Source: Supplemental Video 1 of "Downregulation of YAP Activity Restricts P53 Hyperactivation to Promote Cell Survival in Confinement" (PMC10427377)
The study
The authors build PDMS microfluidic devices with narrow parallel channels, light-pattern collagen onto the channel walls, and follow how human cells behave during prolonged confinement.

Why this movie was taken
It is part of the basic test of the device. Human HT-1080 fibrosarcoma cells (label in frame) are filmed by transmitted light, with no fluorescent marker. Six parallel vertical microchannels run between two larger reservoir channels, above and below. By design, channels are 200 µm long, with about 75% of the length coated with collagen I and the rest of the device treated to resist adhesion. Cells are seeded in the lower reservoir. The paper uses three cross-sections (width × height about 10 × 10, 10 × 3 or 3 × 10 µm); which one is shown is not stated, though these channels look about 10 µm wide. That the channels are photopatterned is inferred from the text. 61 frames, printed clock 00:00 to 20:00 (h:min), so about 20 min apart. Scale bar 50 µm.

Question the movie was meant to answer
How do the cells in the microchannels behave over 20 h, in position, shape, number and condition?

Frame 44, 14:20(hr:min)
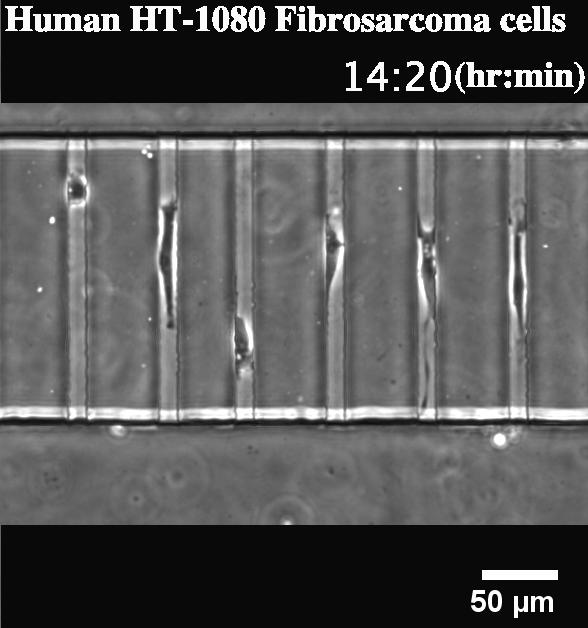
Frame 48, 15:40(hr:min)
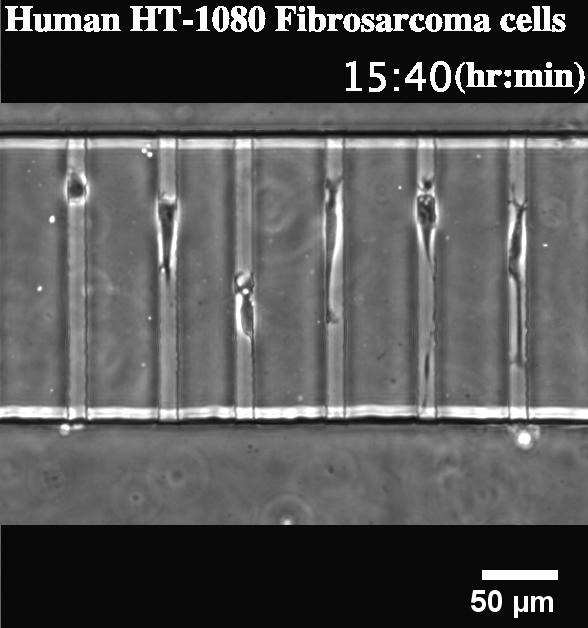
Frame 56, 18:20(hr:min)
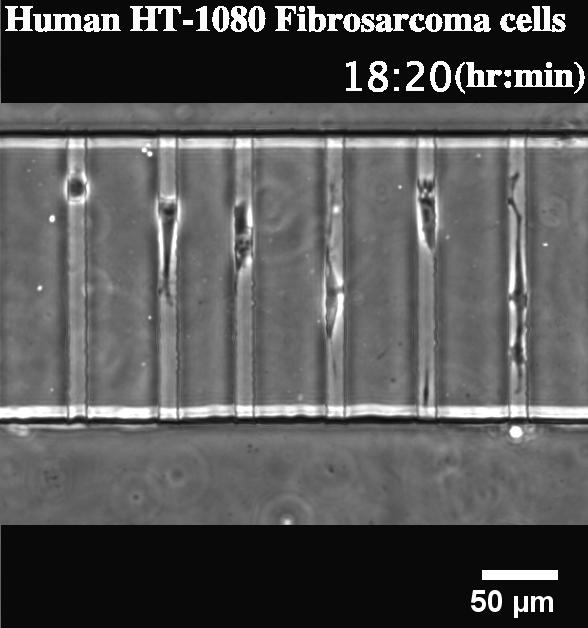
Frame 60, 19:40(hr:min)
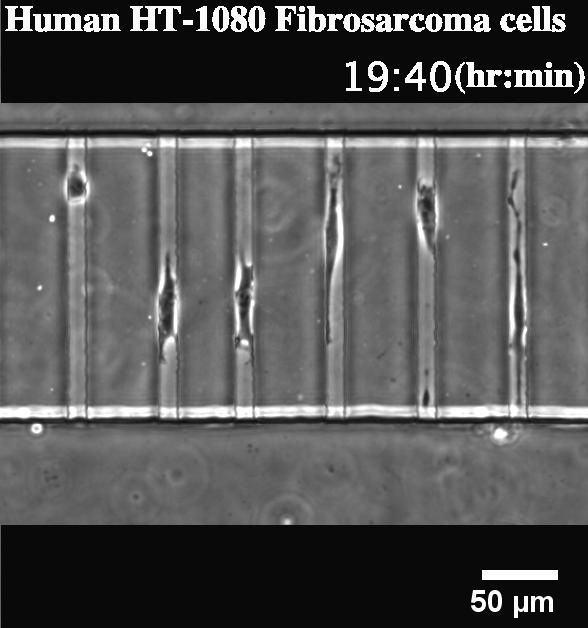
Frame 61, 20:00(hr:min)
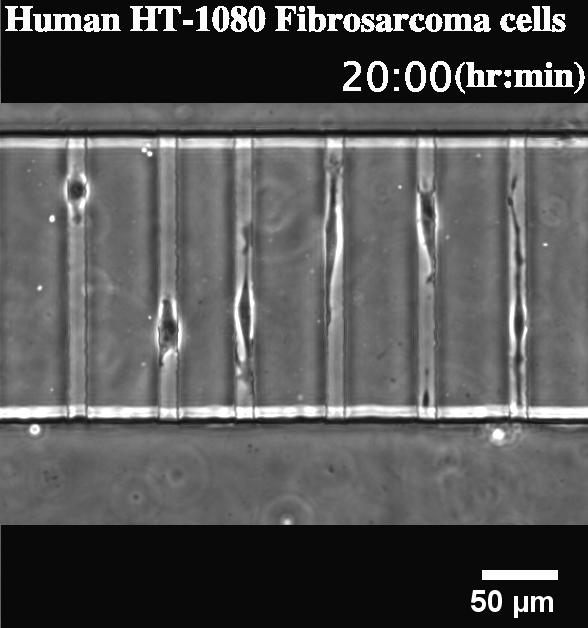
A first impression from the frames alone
The proposed upper track limit seems to soften with time, as fine processes invade the avoided stretch. Seen: through the first 14 h nearly all cells, the first excepted, stop with flat upper ends about 35 µm below the upper mouth. From about 15:00 the fourth, fifth and sixth cells send lobes or thin processes 10 µm or more farther, and the fourth's faint lobe comes within about 10 µm of the mouth by 19:40. The second and third still stop at the old level. Inference: repeated visits may deposit fibronectin or membrane residue that extends the track, or passivation may decay, or collagen may be graded. Late, channel-specific creep would be a cell-made change in the device, important for long-term confinement assays.

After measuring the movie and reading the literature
Late cell footholds beyond the usual turning point
In one film, three of the five tumour cells that had been turning back about 35 µm short of the upper channel exit pushed thin processes well past that point after about 15 hours, and two of the three kept them there for one to five hours; why is untested.

What decides the cause was not done: no collagen or fibronectin label in this film, no aged empty channels, and only five informative cells. Two further films were examined and neither shows a late step.

What is seen is sound. HT-1080 cells shuttle along the channels, and in five of six they usually turn back about 35 µm below the upper mouth. From 15:00 to 15:40 three of these five (fourth, fifth, sixth) pass that level, to about 17, 14 and 19 µm; the fourth later reaches 6 µm. The second and third stand at the old level in the same hours and never pass it. The result holds for cut-offs of 20-27 µm and is not drift, focus or background.

Two of the three keep their hold. The sixth cell's branch stays near 19 µm for 5 h. When the fourth cell goes to the bottom, a thread remains in the upper stretch for an hour, and no such thread is present in 18 earlier frames with the cell away. Its tip wavers and then shortens to 33 µm, so wall attachment is inferred. The fifth cell falls back to about 26 µm.

'Softening with time' is weaker. The first cell crossed at about 03:00 and stayed; a daughter in the fifth channel crossed at 01:00-01:20. Thus the stretch was passable from the start. Early against late stays give 1 of 12 versus 3 of 5, p = 0.053, with stays not independent.

Deposited matrix is possible but unsupported: time at the limit does not separate crossers (12, 15, 35 frames) from non-crossers (24, 14), and the third channel had five stays without crossing. Cell size also fails, since the second and third cells are large. Device-wide decay fails to explain the same two channels. The paper's images show a fairly sharp collagen end, which argues against a broad gradient. I favour a leaky barrier that some cells can hold, at under even odds.

Nearest print: MDA-MB-231 cells on PEG-bounded lanes send protrusions into PEG that retract (PMC7153896). What is left is that two cells here held theirs for one to five hours. MDCK cells widen their own track stepwise (PMC8257581), which is not the pattern here. The source paper gives entrapment percentages and does not, in the text, Figs 1-3 or Supplementary Figs 1-2 opened, describe this.

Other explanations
1. Cell-made extension by deposited matrix or residue (about 20%). For: ch4 makes four earlier turns at an unchanged level, crosses on its fifth stay and returns farther (17, then 6 µm). Against: frames at the limit before frame 46 do not separate crossers (12, 15, 35) from non-crossers (24, 14); ch3 had five stays without crossing; no gradual creep before the step; ch1 crossed on its first arrival.
2. Device-wide loss of passivation with time (about 15%). For: 3 neighbours change within about 40 min. Against: ch2 and ch3 are at the limit during those hours without crossing; ch5 falls back; no late step in 2 of 2 other movies.
3. Change of cell state only (about 15%): cells elongate, bleb or branch. For: ch4 area 552 to 1006 µm2 between frames 45-47 and 48-51. Against: ch6 persists 5 h and ch4 leaves a thread.
4. Coincidence of a few independent cells (about 4%) or imaging artefact (about 1%). Fisher on stays, 1 of 12 early versus 3 of 5 late, gives p = 0.053 and stays are not independent, so a time trend is not statistically established.

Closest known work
Nearest: PMC7153896 (passages opened). MDA-MB-231 cells shuttle on lanes bounded by PEG; transient actin protrusions into PEG occur in many instances and retract because adhesions do not form. Same: shuttling and forays into PEG. Left as new: processes that last 1-5 h, in 2 cells, after many hours of turning back.
PMC8257581 (passages opened): MDCK, Caco2 and some RPE1 cells reverse at the edge of their own footprint, deposit fibronectin and laminin, and overshoot in increments. Differs: uniformly adhesive lines and gradual growth; no visit dependence seen here.
PMC10427406 (passages opened): macrophages cross PLL-PEG gaps, almost none of 25 cell types do.
PMC7511357 (passages opened): gap bridging with matrix on the far side.

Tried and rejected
Drift and focus: no. Blank strips in the upper rows: no detections. Thread in ch4 as a standing mark: absent in 18 earlier away frames. Limit cut-off and threshold: same three channels. Stays and dwell as predictor: fail. Cell area as predictor: fails. Late-step search in 2 other movies: none. Ghost tips in ch2, frames 15-30, come from the median background and were left out. The Video 2 activity measure is rough and only its sign is used.

